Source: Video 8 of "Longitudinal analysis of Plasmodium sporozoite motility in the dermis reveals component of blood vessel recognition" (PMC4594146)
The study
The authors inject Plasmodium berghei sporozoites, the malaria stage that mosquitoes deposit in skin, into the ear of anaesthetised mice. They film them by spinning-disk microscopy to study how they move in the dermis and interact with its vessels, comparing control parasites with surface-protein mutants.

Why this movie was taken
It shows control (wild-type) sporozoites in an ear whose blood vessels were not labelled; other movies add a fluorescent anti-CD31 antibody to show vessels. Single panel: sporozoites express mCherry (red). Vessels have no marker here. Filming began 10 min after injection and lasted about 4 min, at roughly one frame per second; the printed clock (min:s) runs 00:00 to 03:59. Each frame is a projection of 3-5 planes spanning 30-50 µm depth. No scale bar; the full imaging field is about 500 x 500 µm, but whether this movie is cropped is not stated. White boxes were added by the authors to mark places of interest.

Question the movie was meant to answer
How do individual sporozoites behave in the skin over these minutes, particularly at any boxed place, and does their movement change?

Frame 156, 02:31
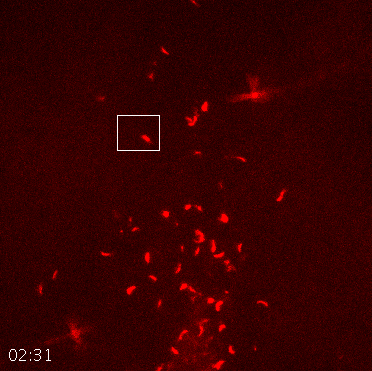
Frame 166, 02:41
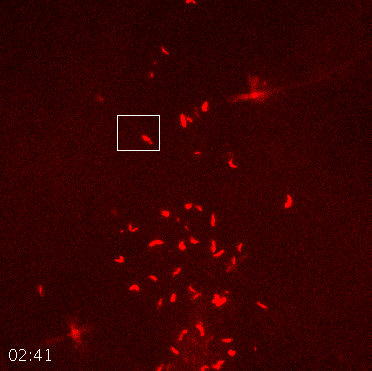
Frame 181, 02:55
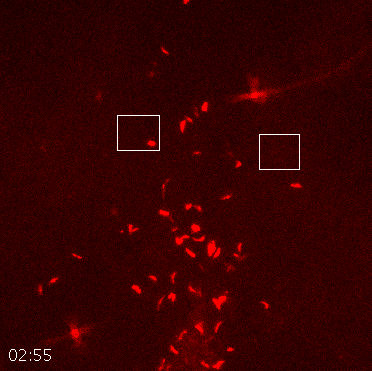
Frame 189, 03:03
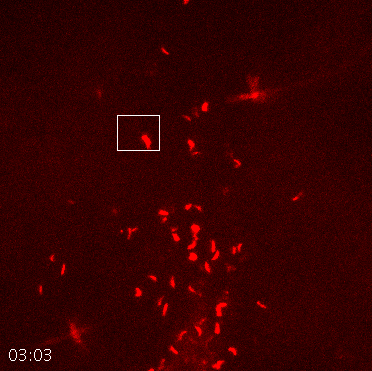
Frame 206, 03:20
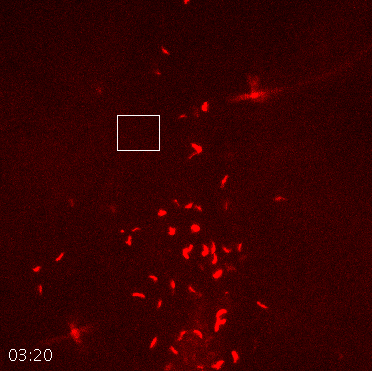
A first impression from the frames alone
A near-stationary sporozoite pivots and is then swept away as a segmented streak. Seen: the boxed cell is present and steep at 03:03. At 03:04 a broken streak begins at the lower edge of the box and reaches the crowd, and the box stays empty to 03:59. The notes estimate 50-110 µm/s, far above gliding speed. Established: sudden acceleration and loss from view is how blood entry is recognised. Inference: the cell entered, or let go inside, an unlabelled vessel. The frames cannot tell a wall crossing at 03:03 from the release of a cell that was already inside and attached to the wall. This second reading deserves equal weight, because the cell was almost still for three minutes.

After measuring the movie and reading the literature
Swept malaria parasites share one hidden route
A malaria parasite that had crept for three minutes in mouse skin turned and was whisked away along an invisible channel, probably a blood vessel, and one other parasite swept into the same channel seconds earlier may have stopped there and crept back before it too vanished.

What cannot be tested comes first. This movie has no vessel label, flow tracer or separate planes, so neither crossing of a wall nor position inside a lumen is seen.

What is seen is clear. The boxed parasite moves only 8.7 px net in 160 frames, advances slightly, looks short and round for seven frames, backs up, and turns toward the line it is about to take. In the next frame it is a row of separate images leading out of the box. Exposing 3-5 planes in turn and projecting them (Methods) would make such a broken streak. Image spacing gives roughly 85-150 px/s, if five planes are assumed; micrometres are inferred from cell size. It continues past the crowd to about (132,355) by frame 192. Six of six other patches stay within 0.3 px, so it is no jolt.

Ten seconds earlier another parasite, coming from the direction of the second box, is swept onto the same lane. All 11 detector hits in the movie lie on these two routes or their extension. Two of two swept cells sharing a path points to one channel. That it is a blood vessel is inference, and the authors' own scoring.

When did the boxed cell enter? Shortening and turning suggest a late stepwise entry, but a base-rate test counts against reading much into them: 2 of 10 slow tracks show sustained shortening, and 8 of 10 show large measured turns, some of it noise. I therefore leave entry and release from inside nearly equal, as the first reader did.

The event itself belongs to the paper: the Video 8 caption marks the boxes as blood invasion by sudden speed, and Figure 5E counts such events. The other figures viewed do not show it singly. The nearest paper opened, PMC10205706, describes the slow phase near entry and brief movement of <15 µm inside before flushing.

What is left as possibly new is one cell. The second parasite is carried 12-22 px per frame, then an object sits at (163,227) and no onward streak follows in frames 183-190, while the same lane test detects the later passages. Its visible lower edge retreats upstream at about 2 px/s, and signal under the static neighbour rises meanwhile. Against this, nothing emerges above the neighbour, fading or sinking would also shrink the visible part, and the first cell passes about 4 px to one side. It is gone by frame 192, within two frames of that passage; surge, contact and chance are untested. Labelled vessels, a flow tracer and fast volumes would decide.

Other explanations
1. Cell 1 was already inside and wall-attached, then let go (about 0.4). For: three near-still minutes. Against: it lay ~20-35° off the later flow line for most of that time, weak evidence. Not excluded.
2. Stage or tissue jolt: excluded.
3. Lymphatic drift (about 0.05): the paper defines it as slow sideward drift; cell 1 is far faster. Cell 2 is slower but on the same lane.
4. Gliding alone: excluded for cell 1 by speed.
5. For cell 2's object: a different cell rising into focus, or a cell outside the vessel (about 0.35).
6. For the near-coincident departures (within ~2 frames; one pair): flow surge, contact with cell 1, or chance. Untested; no choice made. Cell 2 was ~5 times slower in the lane 8-12 s earlier, which could be flow change or rolling.

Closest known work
Nearest: PMC10205706 (Formaglio 2023, opened in passages). Invaders switch to low motility close to the entry point before being flushed (88% within 10 µm); the rest moved <15 µm inside the vessel, then were carried away. Same: slow phase, brief movement inside, flushing. Left as new: stopping again after being carried, in one cell.
PMC4594146 (source, opened in passages): same event scored as blood invasion.
PMC8033530 (opened in passages): same scoring rule in three species.
PMC4594263 (opened): Insight; slowing around vessels before entry.
PMC6247089 (opened in passages): nothing on this sequence found.
PMC8247013 (opened in passages): sporozoite sequestration in liver sinusoids, not skin vessels.

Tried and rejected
First tracking pass included the white box, replaced by a check. Background search for a vessel along the route: nothing usable. Pivot as a specific sign of release: weakened by the base rate, 2 of 10 slow tracks shorten. Video 7 detector hits at frames 107-109 are a moving drawn circle. Late dim objects near (130,355) in frames 192-196 not assigned to a cell. Flow surge as common cause: one pair, not testable.

